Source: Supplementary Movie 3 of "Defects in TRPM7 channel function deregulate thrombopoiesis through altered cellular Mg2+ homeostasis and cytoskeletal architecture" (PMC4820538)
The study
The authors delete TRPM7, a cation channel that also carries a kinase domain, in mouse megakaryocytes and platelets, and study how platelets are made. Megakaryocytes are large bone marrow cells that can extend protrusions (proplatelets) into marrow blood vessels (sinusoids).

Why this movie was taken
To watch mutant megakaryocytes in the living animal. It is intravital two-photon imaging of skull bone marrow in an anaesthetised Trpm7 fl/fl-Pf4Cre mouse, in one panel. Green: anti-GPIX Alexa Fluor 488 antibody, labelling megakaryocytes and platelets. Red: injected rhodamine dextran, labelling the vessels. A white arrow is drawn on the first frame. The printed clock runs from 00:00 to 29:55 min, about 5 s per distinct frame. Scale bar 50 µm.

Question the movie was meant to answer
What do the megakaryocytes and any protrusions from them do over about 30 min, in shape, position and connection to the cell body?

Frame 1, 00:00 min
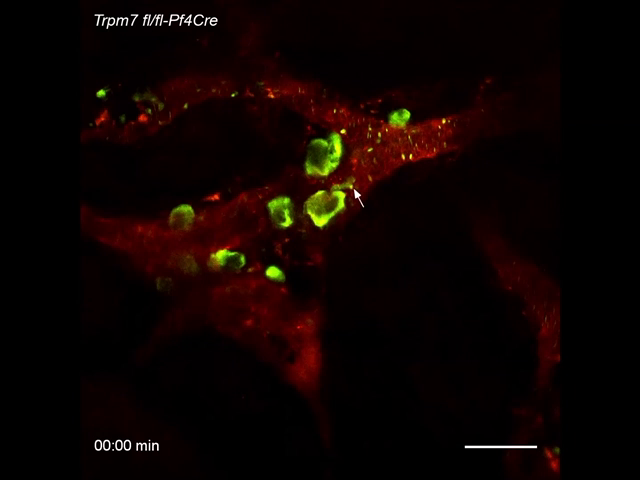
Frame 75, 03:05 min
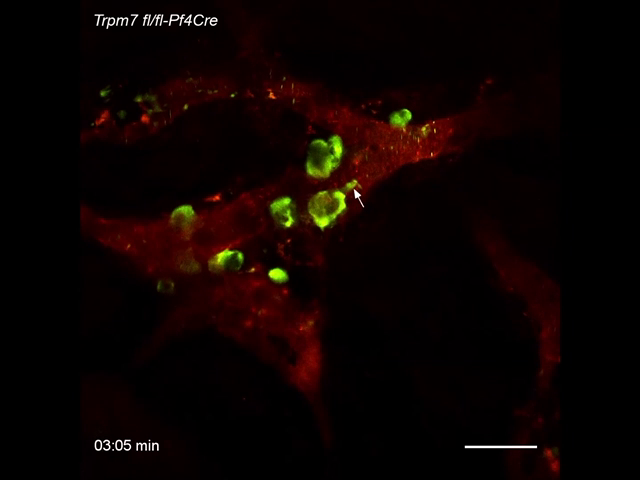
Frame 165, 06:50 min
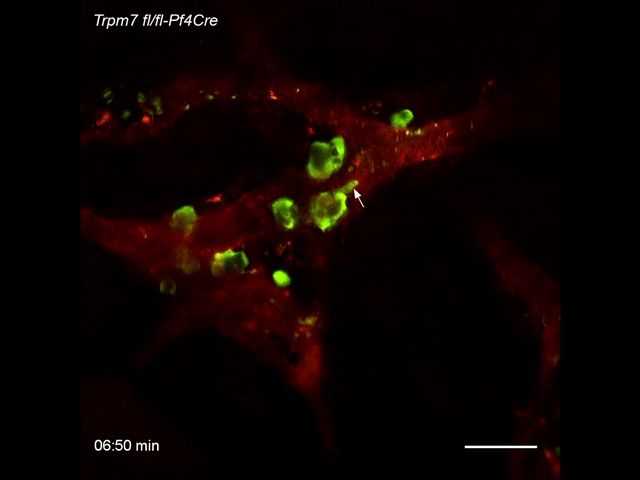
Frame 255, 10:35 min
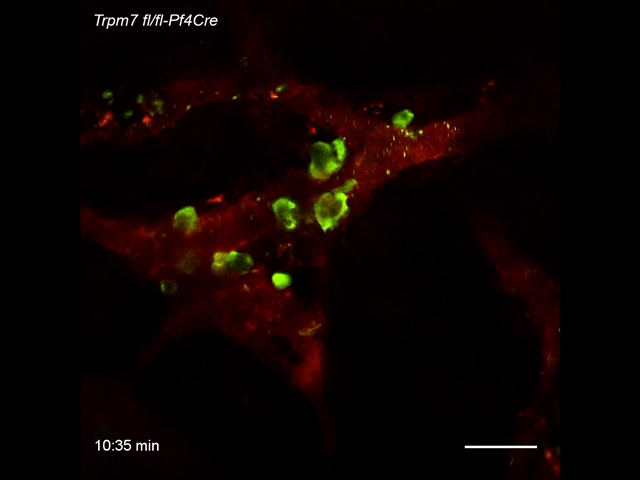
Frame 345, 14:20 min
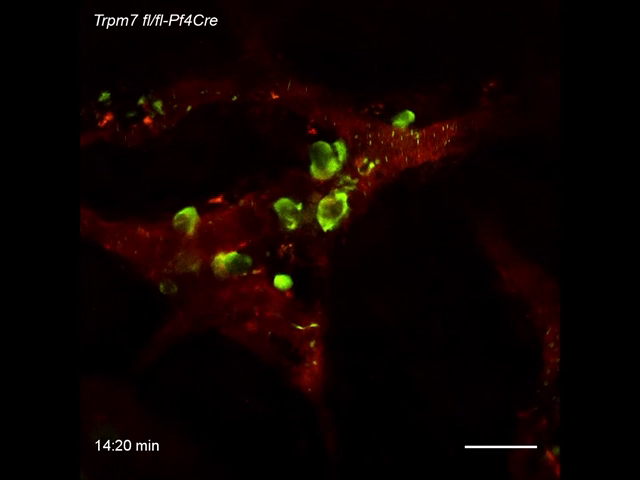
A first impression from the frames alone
A short protrusion stalls for about 11 min, then becomes beaded in place without lengthening first. Frames: the process stays about 10–13 µm long until about 11 min. A GPIX-positive rod is held at its tip from 11:05, beads lie on the shaft by 11:50–12:10, and the site is a ragged patch by 14:20, before the abrupt depth shift at 14:50. Established: proplatelets are usually described as elongating before or while they form platelet-sized swellings. Inference: in this TRPM7-null cell, elongation and beading may be uncoupled, so the pinching machinery may act on a process that cannot grow. Adherent platelets covering the stub could look the same, and no piece is seen leaving.

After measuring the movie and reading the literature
Beads near a stalled stub: likely visiting platelets
One mutant platelet-making cell keeps a short arm of unchanged length for about ten minutes, and the beads that then gather there start beyond its tip and around dark gaps in the blood dye, so they are more likely platelets from the blood than the arm dividing, although beads lying over the arm itself cannot be told apart.

This is one event in one cell, and the deciding tests (a separate platelet label, a leukocyte marker, a z-stack) cannot be run on this movie. What follows on origin is inference.

The stall is seen. After pointing sideways at 8-12 µm for two minutes, the process swings or extends to about 14 µm and then holds 12.8-14.6 µm until about 12 min. This is the published phenotype: the authors report short, bulky protrusions that stay attached, and Fig. 2f prints this cell at about 10:55. No supplementary figure caption adds to it.

The beads are seen too, but the first reader's account of them is doubtful. The rod at 11:05 appears within one sampled step beyond a smooth tip and then moves outward. The first rise in GPIX signal is off the shaft, from 1.8k to 6.9k, while the shaft hardly changes and the cell body is steady: signal is added rather than redistributed. A dark, dye-excluding core opens beside the tip as more spots appear, with the green rim 4-5 µm from its centre; the ring score rises from 14.6 to 51.6. By 14:20 two rings are present, one lying over the stub. A cluster also forms on the vessel wall under a second megakaryocyte without a stub.

Several results go the other way. Of seven lasting spots born in frames 265-311, four lie over the shaft and three off it; later, five of seven are off it. The detector also marks four shaft spots before the event, so this count cannot prove either origin. After frame 307 the on-shaft signal falls by almost half as the off-shaft signal rises, which fits some shaft material moving outward, though the shaft had the same low level at frames 181-239. Bead colour is nearer the cell body than flowing platelets. Earlier frames overlap with the void measure, and 19% pass the ring score.

I therefore put 0.62 on platelets gathering from the blood, 0.22 on the shaft itself beading or fragmenting, and 0.10 on a docked cell breaking it up. In 0 of 2 other movies (one mutant, one wild type) does a stalled stub bead.

Uncoupling of elongation from beading is not supported here. Short, thick shafts with fewer, larger beads are in any case known from cultured myosin IIA mutant megakaryocytes. What survives, the stalled attached stub, is in the source paper; the gathering of beads round dark cores is a single unexplained event.

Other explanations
1) The stalled shaft itself beads or fragments (first reader), 0.22. For: 4 of 7 early spots over the shaft, bead colour nearer the cell body, and on-shaft signal falling after frame 307. Against: the first rod starts off the shaft, the first gain is added signal, ring geometry, and 5 of 7 later spots off the shaft. Tests needed (lineage label, z-stack) cannot be run here.
2) An unlabelled cell docks and breaks up the stub, 0.10. For: dark core beside the tip as the shaft becomes ragged and then loses signal. Against: the rod arrives before a clear core, a wall cluster forms without a stub, and no piece was followed off the shaft.
3) Focus shift, 0.04. It explains frames 357-359 and near 470; body signal is steady over frames 267-305, but rises 4-10% in frames 307-337, so a small shift may contribute to the later shaft loss.
4) Display, saturation or duplicates, 0.02: saturation lies in cell bodies and no duplicates were found.

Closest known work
Nearest opened: PMC4820538 (source; keyword passages and Fig. 2): same cell, same stalled stub. Left over as new: only the gathering of beads round dark cores after 11 min, in one event of unproven origin.
PMC3748045 (opened by keyword): cultured Myh9 R702C megakaryocytes have shorter, thicker shafts with fewer, larger beads. So short beaded shafts are already known when myosin IIA is altered; differs in culture and in lacking a time order.
PMC6211653 (opened by keyword): large protrusions without bulges, 4-10 µm wide, are the main form in normal mice and extend and retract over 20 min. No beading or platelet arrival in passages read.
PMC10572188 (abstract only): fetal platelets bud from megakaryocytes without proplatelets.
PMC6828708 (abstract only): adherent neutrophils promote platelet aggregation in venules.
Neutrophil 'plucking' of megakaryocytes is a lead from memory; two searches did not find it.

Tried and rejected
Red/green colour to separate shaft from platelets: overlapping and background-dependent. First void search hit the dark edge outside the vessel; repeated with seeds at the tip, which were chosen by eye. Lumen control of the ring score is contaminated by a megakaryocyte and unused. GPIX totals before frame 180 include the drawn arrow and are not compared. Counts of persistent spots rise in main (16.8 to 26.2) and wild type (23.2 to 38.7), not in s3, but include cell texture. Spot births on the shaft do not separate beads from shaft texture.

